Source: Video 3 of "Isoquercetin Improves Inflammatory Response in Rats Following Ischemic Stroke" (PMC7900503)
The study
The authors test isoquercetin, a plant flavonoid, in rats with a temporary blockage of the middle cerebral artery, and in primary rat cortical neurons (from day 17 to 18 embryos) deprived of oxygen and glucose and then returned to normal conditions (OGD/R).

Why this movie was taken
It is one of five time-lapse movies of the cultured neurons used to follow cell shape and survival during 24 h after deprivation. The groups are control (no deprivation), vehicle (6 h deprivation, then 24 h reperfusion), and deprivation plus isoquercetin at 20, 40 or 80 µg/ml. The file has no descriptive caption or label; from file order it is probably the 20 µg/ml group, but this is not certain. Single panel, relief-like transmitted light in greyscale, no fluorescent marker. 287 frames; if they span the 24 h, about 5 min apart (inferred). No clock or scale bar is visible in the frames supplied.

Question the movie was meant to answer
What happens to the cell bodies and processes of the neurons over the recording, and how many cells survive in this condition?

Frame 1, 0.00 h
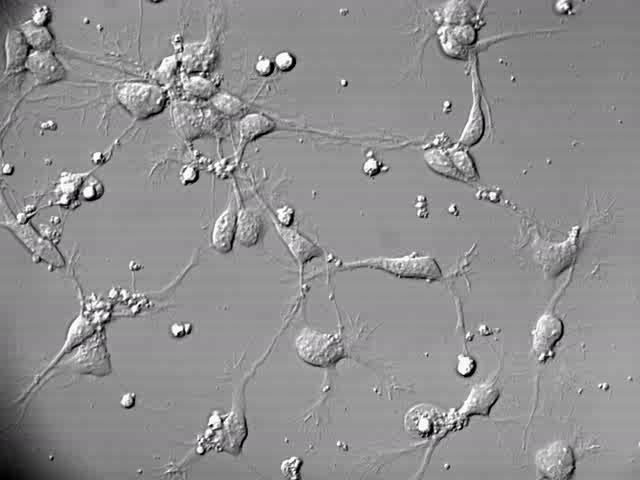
These are embryonic rat cortical neurons on a flat substrate, some single and some clumped, joined into a sparse network by their processes. Microtubules and actin hold each process out, adhesion anchors it, and its tip explores with actin-rich filopodia. All of this, along with the ion pumps that set cell volume, runs on ATP. Oxygen and glucose deprivation is known to cut that ATP, letting sodium, calcium and water enter. Restoring supply then adds oxidative stress and calcium overload, so neurons may swell and lyse or shrink and bleb over hours. The experiment asks whether isoquercetin, probably at its lowest dose here, limits that delayed loss.

At the start most neurons are still attached and structurally intact. Their somata are smooth-edged and spread or tapered, long processes bridge neighbouring clusters, and several cells carry fans of fine branches, so adhesion and cytoskeleton have largely held. Some damage is already present: compact, highly refractile spheres look like dead or detached cells, and granular clusters on several somata and processes are probably blebs or fragments of dead neighbours. One soma near a debris cluster encloses a large round body, perhaps a vacuole or an overlying remnant. A single frame cannot show whether deprivation or plating caused this, nor which intact cells are already committed to die.

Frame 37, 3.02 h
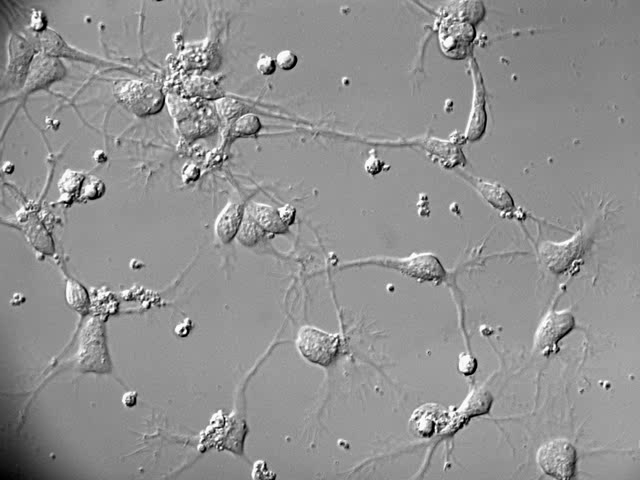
Many of these neurons are still motile and remodelling their processes, which takes ATP, so their energy supply is at least partly working. The tapered soma below the large cluster slides back along its process, mostly between 1.5 and 2.5 h, and comes to rest against the neighbouring pair as a trio. On the right, one soma of a touching pair leaves its partner at about 1.8 h and travels along the strand towards the next neuron, and at lower left a small soma climbs off its triangular neighbour to a debris clump. This looks like somal translocation, which in immature neurons uses dynein, actomyosin and tension along the leading process (PMC7490296). Passive pulling by neurite tension is an alternative, especially for the trio.

Processes also grow: the central bipolar neuron sends a branch towards its right-hand neighbour while its soma shortens, and fine arbors spread between the right-hand cells. Damage is local. A smooth side process at the upper cluster thins to a faint, beaded remnant, suggesting retraction or degeneration. Most of the refractile spheres barely change, and no intact soma clearly lyses, so there is no obvious wave of death yet.

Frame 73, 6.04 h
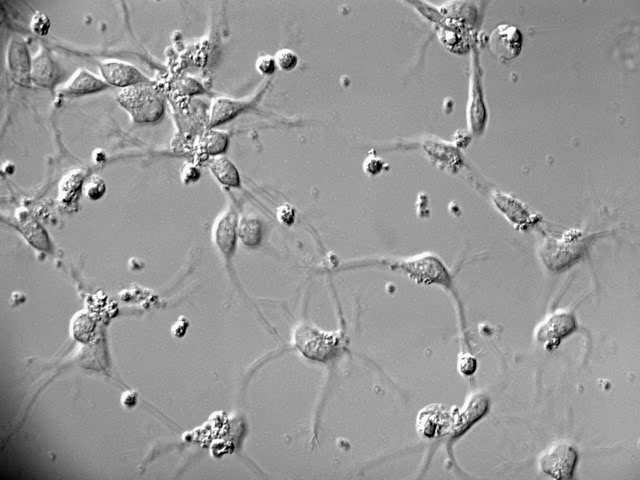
The neurons keep rearranging without obvious new death, so most still seem able to power motility. The tapered soma leaves the trio for the far side of a debris clump by about 3.4 h, comes back against the pair, goes out again, then from about 4.8 h travels up the strand to the edge of the large cluster by 6 h. These repeated reversals favour active translocation, though neurite tension could contribute. Other somata move along the strand on the cluster's far side, and the small soma at lower left slides back past debris onto its triangular neighbour.

Connections are exchanged too. The long bundle from the large cluster to the right-hand chain thins, then parts between about 5.5 and 6 h, probably through retraction or local degeneration. Meanwhile, one of the remaining pair sends a thin process to the central multipolar neuron. Fine side branches look sparser on several cells, but the image softens over the same period, so this need not be pruning. The refractile sphere at upper right drifts in from outside, so it is not a local death.

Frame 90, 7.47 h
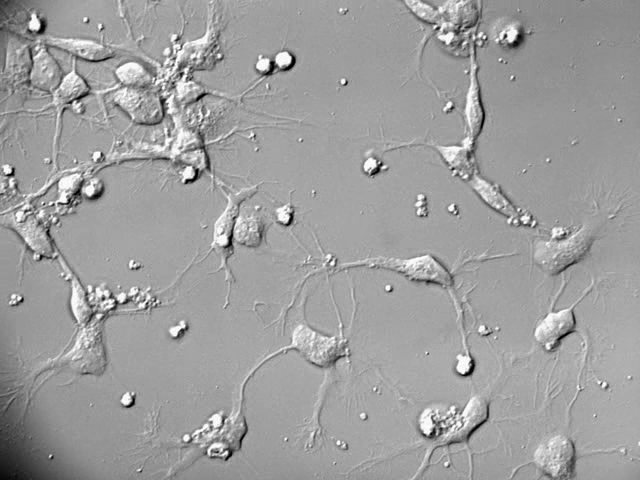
One neuron now breaks down while its neighbours keep moving, the first clear local death of the recording. The left cell of the pair below the large cluster pulls its process back from the central multipolar neuron by about 7.1 h. Within the next 15 min its soma turns coarse and its contents condense into a refractile sphere, leaving an irregular body with a short, branched stump. A thin process still joins it to the debris-laden neuron at lower left. Delayed apoptosis or necrosis after deprivation would both fit, and without a membrane or caspase marker they cannot be told apart. The cell touching it stays intact, so the failure is not spreading by contact.

Elsewhere, motility persists. The soma that travelled up the strand tucks into the large cluster, and from about 6.7 h another soma slides out along the upper bundle. In the right-hand chain, two separated somata draw together, by migration or neurite tension. The central bipolar neuron extends towards its right-hand neighbour by 6.7 h, then partly draws back, as exploratory neurites do.

The dense fine branches at 7.47 h appear abruptly with a focus change, so they are not sudden growth. A granular, vacuole-bearing cell in the large cluster may also be injured, but it remains attached.

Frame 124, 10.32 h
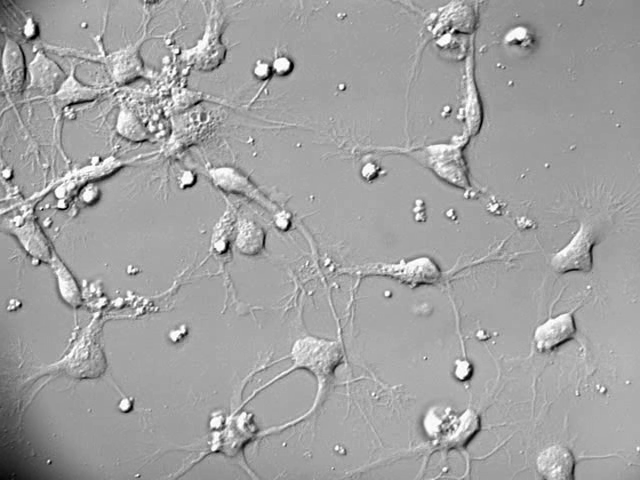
A second breakdown follows, this time in the large cluster, while neighbours keep migrating and growing. Two somata overlap there, and a third slides up beside them at about 8.3 to 8.6 h. The overlapping pair loses its relief within about 10 min, near 9.5 to 9.7 h, and by 10.2 h only a field of granules and blebs remains beside the smooth third soma. So fast a loss fits membrane rupture or late apoptosis, but overlap hides whether one or both cells died, or whether one partly spread beneath. The cell that collapsed earlier in the pair below is now granular with beaded processes, consistent with its death. The vacuolated cell stays flat and attached, so vacuoles have not meant rapid collapse.

Processes from the cluster reach the central multipolar neuron by about 9.8 h, and a spindle-shaped soma appears on this track by 10.2 h, probably migrating out. Another soma leaves along the lower-left bundle, while the one on the upper bundle reverses towards the cluster. The multipolar neuron's second process swings onto its debris-laden neighbour, closing a loop. In the right-hand chain, the lower soma slides up against its partner by about 8.7 h and overlaps it in one triangular outline, leaving a debris-studded, beaded trailing process.

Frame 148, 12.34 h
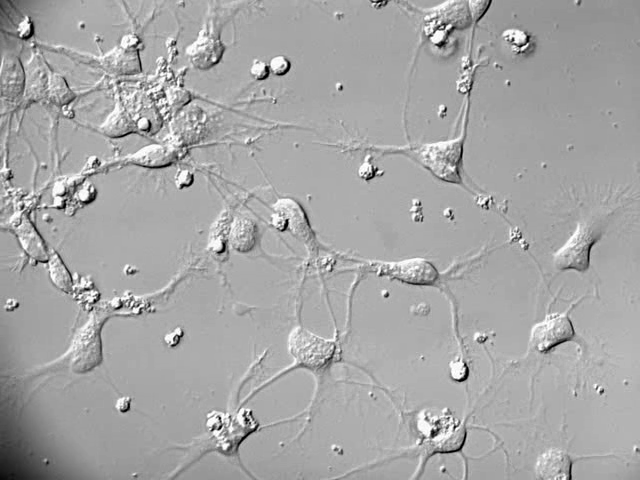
The neurons still migrate, and no further intact soma clearly breaks down, so energy-dependent motility persists. The soma heading out of the cluster pauses at about 10.7 to 11 h, broadens and puts out a side process, then elongates again and squeezes past the refractile debris. That stop-and-go advance suggests active translocation. The soma on the lower-left bundle reverses and rejoins the cluster. In the right-hand chain, the spindle-shaped soma travels up to the top neuron by about 11.7 h; debris follows it along the strand, probably stuck to its trailing process.

The central multipolar neuron re-routes its contacts: its loop process shifts and branches, while another reaches toward the debris-covered neuron at lower right. The triangular group in the chain also touches the large cluster through a thin process near 10.8 h, then loses it by 11.7 h.

In the large cluster, the loose blebs gather into one refractile sphere by about 10.7 h, on a flat, granular field. The cell that died in the pair below the cluster ended the same way, with one sphere in a granular remnant, so this supports a death here, although a surviving cell could still lie under the debris. The neighbour's vacuoles look fainter, perhaps from shrinkage or from focus.

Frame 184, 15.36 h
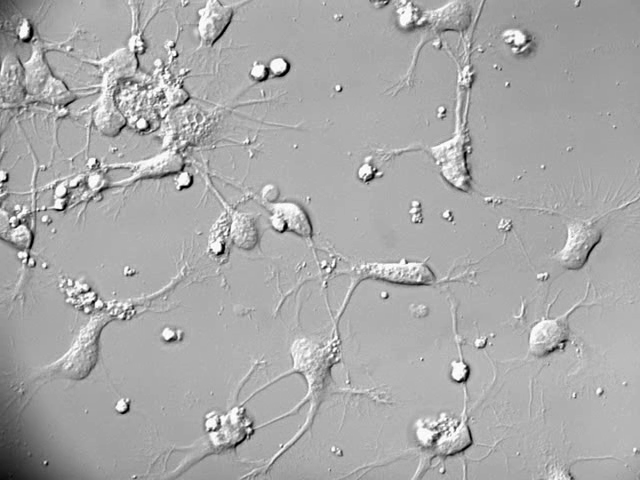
The neurons keep breaking and remaking contacts as their somata move, so cytoskeletal motility persists and no new soma clearly lyses. At lower left, two somata draw together, leave the debris-laden neuron and travel out along the chain by about 14 h, parting that connection. The triangular group of the right-hand chain bridges to the large cluster again from about 12.5 to 13.7 h, then loses the contact. Its outline stretches towards the right-hand neuron and shortens again. Because two somata had overlapped there, this is probably one soma sliding against the other rather than a single cell changing shape.

The central multipolar neuron loses its reach to the lower-right neuron, keeping a branched stump, while its loop process extends past the debris-laden cell. A top-right neuron grows a new branched process. A soma at the lower edge slides out of the field between about 12.3 and 14.2 h, leaving an intact process, so its disappearance is not a death.

In the cluster, two somata join around a granular patch that remains structureless, strengthening the earlier death reading. The neighbouring vacuoles are plain again, so their fading was probably focus. The soma leaving the cluster stalls with a smooth sphere beside it, perhaps a bleb, and one right-hand soma rounds up, possibly from stress.

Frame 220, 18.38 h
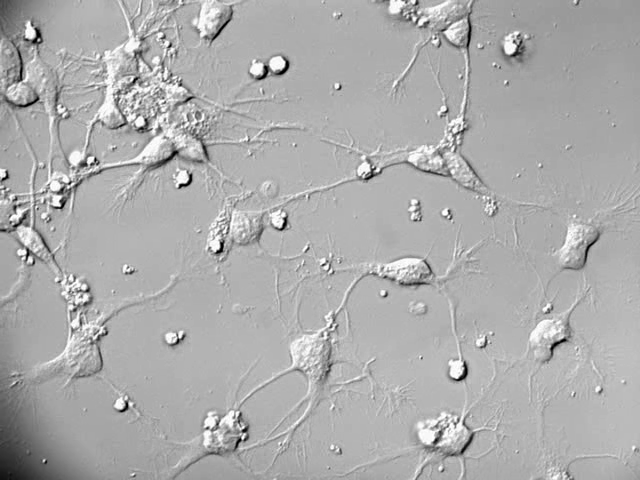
The neurons are still migrating and rebuilding their network, and no new soma clearly breaks down, so energy-dependent motility persists late into the recording. The soma stalled outside the large cluster stretches back along its process by 16.4 h, then covers most of the return within about half an hour and meets the bundle soma at the cluster's edge. This resembles saltatory somal translocation, with elastic recoil also possible. The smooth sphere stays behind and fades, so it was not a bleb still attached to that cell.

In the right-hand chain, the triangular outline opens from about 16 h into two somata. They are most likely the two neurons that slid together hours before, since they touch and part without mitotic rounding. One sends a process past the debris after 17.4 h, bridging to the pair near the cluster by 18.4 h. At lower left, a soma and its process advance onto the debris-laden neuron, restoring that link. The bipolar neuron's process holds the shoulder of the multipolar neuron, and granules that lay on that shoulder begin to ride up it.

The rounded right-hand soma becomes notched but keeps its processes, so its rounding has not led to rapid death. The vacuolated neuron also remains attached.

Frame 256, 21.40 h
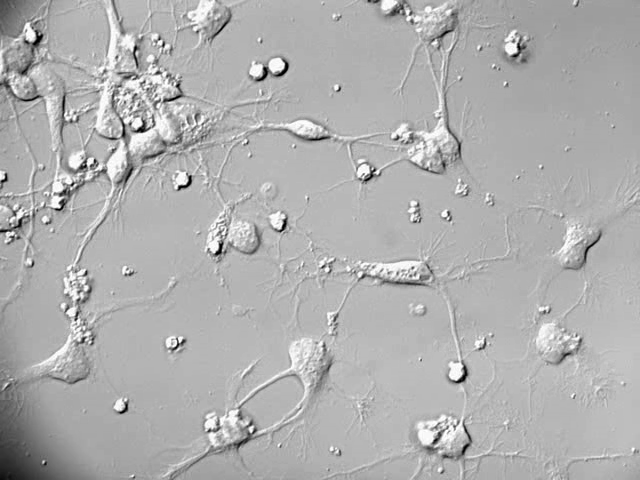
Two neurons make long migrations on newly made tracks, so many cells still power motility nearly a day in. By 18.9 h a process from the bundle soma at the large cluster's edge links to the small lower-left soma. That soma waits beside the debris, then climbs the bridge from about 20 h and docks at the cluster by 21.4 h, leaving a thinning process behind it. Waiting and then moving favours active translocation, with tension possibly helping. A small soma also leaves the top-right pair, descends a new process by 19.4 h, then slows along a strand towards the large cluster. It is probably the spindle-shaped neuron that had climbed to the top neuron earlier, so one cell has made a round trip and set out in a new direction.

The right-hand pair compacts as its lower process withdraws, and its strand to the pair below the cluster is largely lost. The survivor of that pair, beside its dead neighbour, rounds to a smooth oval. The right-hand soma that had rounded turns lumpy but keeps a fan of fine branches, so it may be injured without clearly failing. The central bipolar neuron extends a branch towards its right-hand neighbour, but its soma becomes pitted, perhaps by vacuoles, while the granules on its link to the multipolar neuron shift along that process.

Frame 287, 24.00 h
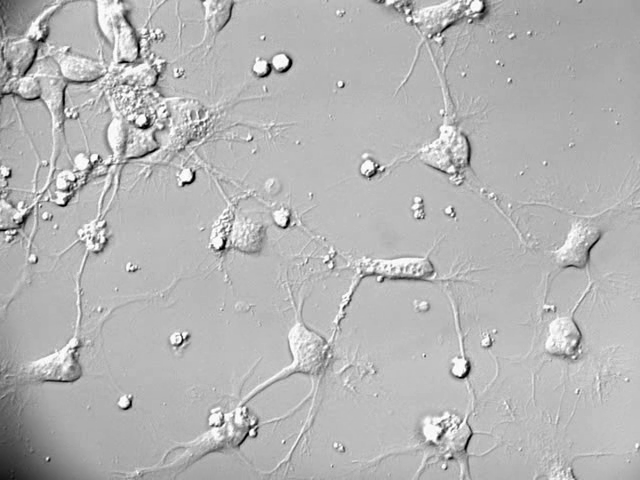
Most neurons are still attached and moving their somata at the end, so energy-dependent motility has lasted the whole recording, with only scattered injury. The small spindle-shaped soma speeds up after its slow phase, reaching the large cluster by about 22.3 h and merging into its outline. The trailing link to the right-hand pair then disappears, while that pair puts out a new process towards the far-right neurons. Within the cluster, the recently docked soma slides up over its neighbour by about 23 h and part of the way back by 24 h, and a soma appears between the cluster and the group beyond it, though overlap hides which cell it is.

The central bipolar neuron's link to the multipolar neuron loosens at about 21.6 h and re-forms by 21.9 h. Its beads include granules carried from the multipolar neuron's surface, so they need not mean axonal degeneration. The bipolar soma withdraws its opposite branch and stays pitted. The lumpy right-hand soma becomes smoother and keeps its fine processes, which argues against deterioration. The survivor of the pair below the cluster alternates between rounded and spread and is spread again at the end, with no sign of the collapse its partner showed. One unlabelled field without matched counts cannot credit this survival to isoquercetin.

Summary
These embryonic cortical neurons spend energy on ion pumping and on microtubule- and actomyosin-driven movement, so continued remodelling reports that their ATP supply is at least partly working. From the start most somata are attached, with processes, among refractile debris from earlier death. Over the first 7 h somata slide along strands and reverse, while the bundle from the large cluster to the right-hand chain parts by about 6 h.

Two breakdowns interrupt this. At 7.1 to 7.3 h the left cell of the pair below the cluster condenses around a refractile sphere, and it is granular with beaded processes by 8.6 h. At 9.5 to 9.7 h two overlapping somata in the cluster lose their relief, leaving granules that gather into one sphere by 10.7 h. Both are quick, local and not followed by death of the neurons touching them.

Migration and contact exchange continue to the end. A soma returns to the cluster by saltatory movement near 16.4 h, and two more reach it by about 21 and 22 h.

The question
The movie answers partly. Most cell bodies persist: the central multipolar and bipolar neurons and most of the right-hand chain can be matched from 0 to 24 h. Processes lengthen, branch, retract and reconnect rather than disappearing together (6.04, 12.34, 18.38 and 24.00 h).

I see two or three probable deaths among roughly 25 to 30 starting somata, all between about 7 and 10 h. The lower-right neuron beside the round, debris-filled body draws in under that debris but keeps a smooth soma and active processes to 24 h, so I count it as alive. The soma at the lower-right edge slides out of the field at about 12.3 to 14.2 h with its process intact, so its fate is unknown. An exact survival count is not possible because cells overlap and cross the edges, and no death marker was used.

The paper's second movie, unlabelled but probably vehicle by file order, starts from a similarly sparse field. At least six of its neurons swell or condense there, and a chain of somata becomes one debris mass. That contrast is in the direction of protection here, but it is one field against another with uncertain labels, so a drug effect cannot be judged.

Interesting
1. Somata pause, reverse and travel along newly made processes, and one probably climbs to the top neuron, waits for hours, then leaves for the cluster. Somata also change places in the paper's dense first movie, probably the control, so this is likely an embryonic migratory programme kept after plating rather than a response to treatment. I am confident of the movement but less so of its mechanism: leading-process tension, actomyosin and dynein are thought to act together (PMC7490296). Doublecortin staining, dynein or myosin II inhibition, and laser cutting of the leading or trailing process would separate these.

2. Vacuoles persist in an attached cluster neuron from about 7.5 to 24 h, and the bipolar neuron becomes pitted late, yet neither collapses, while the cell that did collapse went from smooth to condensed in about 15 min. Vacuoles could be sublethal swelling of endosomes, lysosomes or mitochondria, separate from the fast death. I am moderately sure of the structures but unsure of their cause. LAMP1 and mitochondrial potential dyes, calcium imaging and electron microscopy would test it.

3. Debris remains on living neurons for 24 h, apparently uncleared, and some is carried along processes as they move. Phagocytic glia are probably scarce. I am fairly sure it persists. Adding microglia, with annexin V and propidium iodide, would show whether clearance changes neighbouring survival.

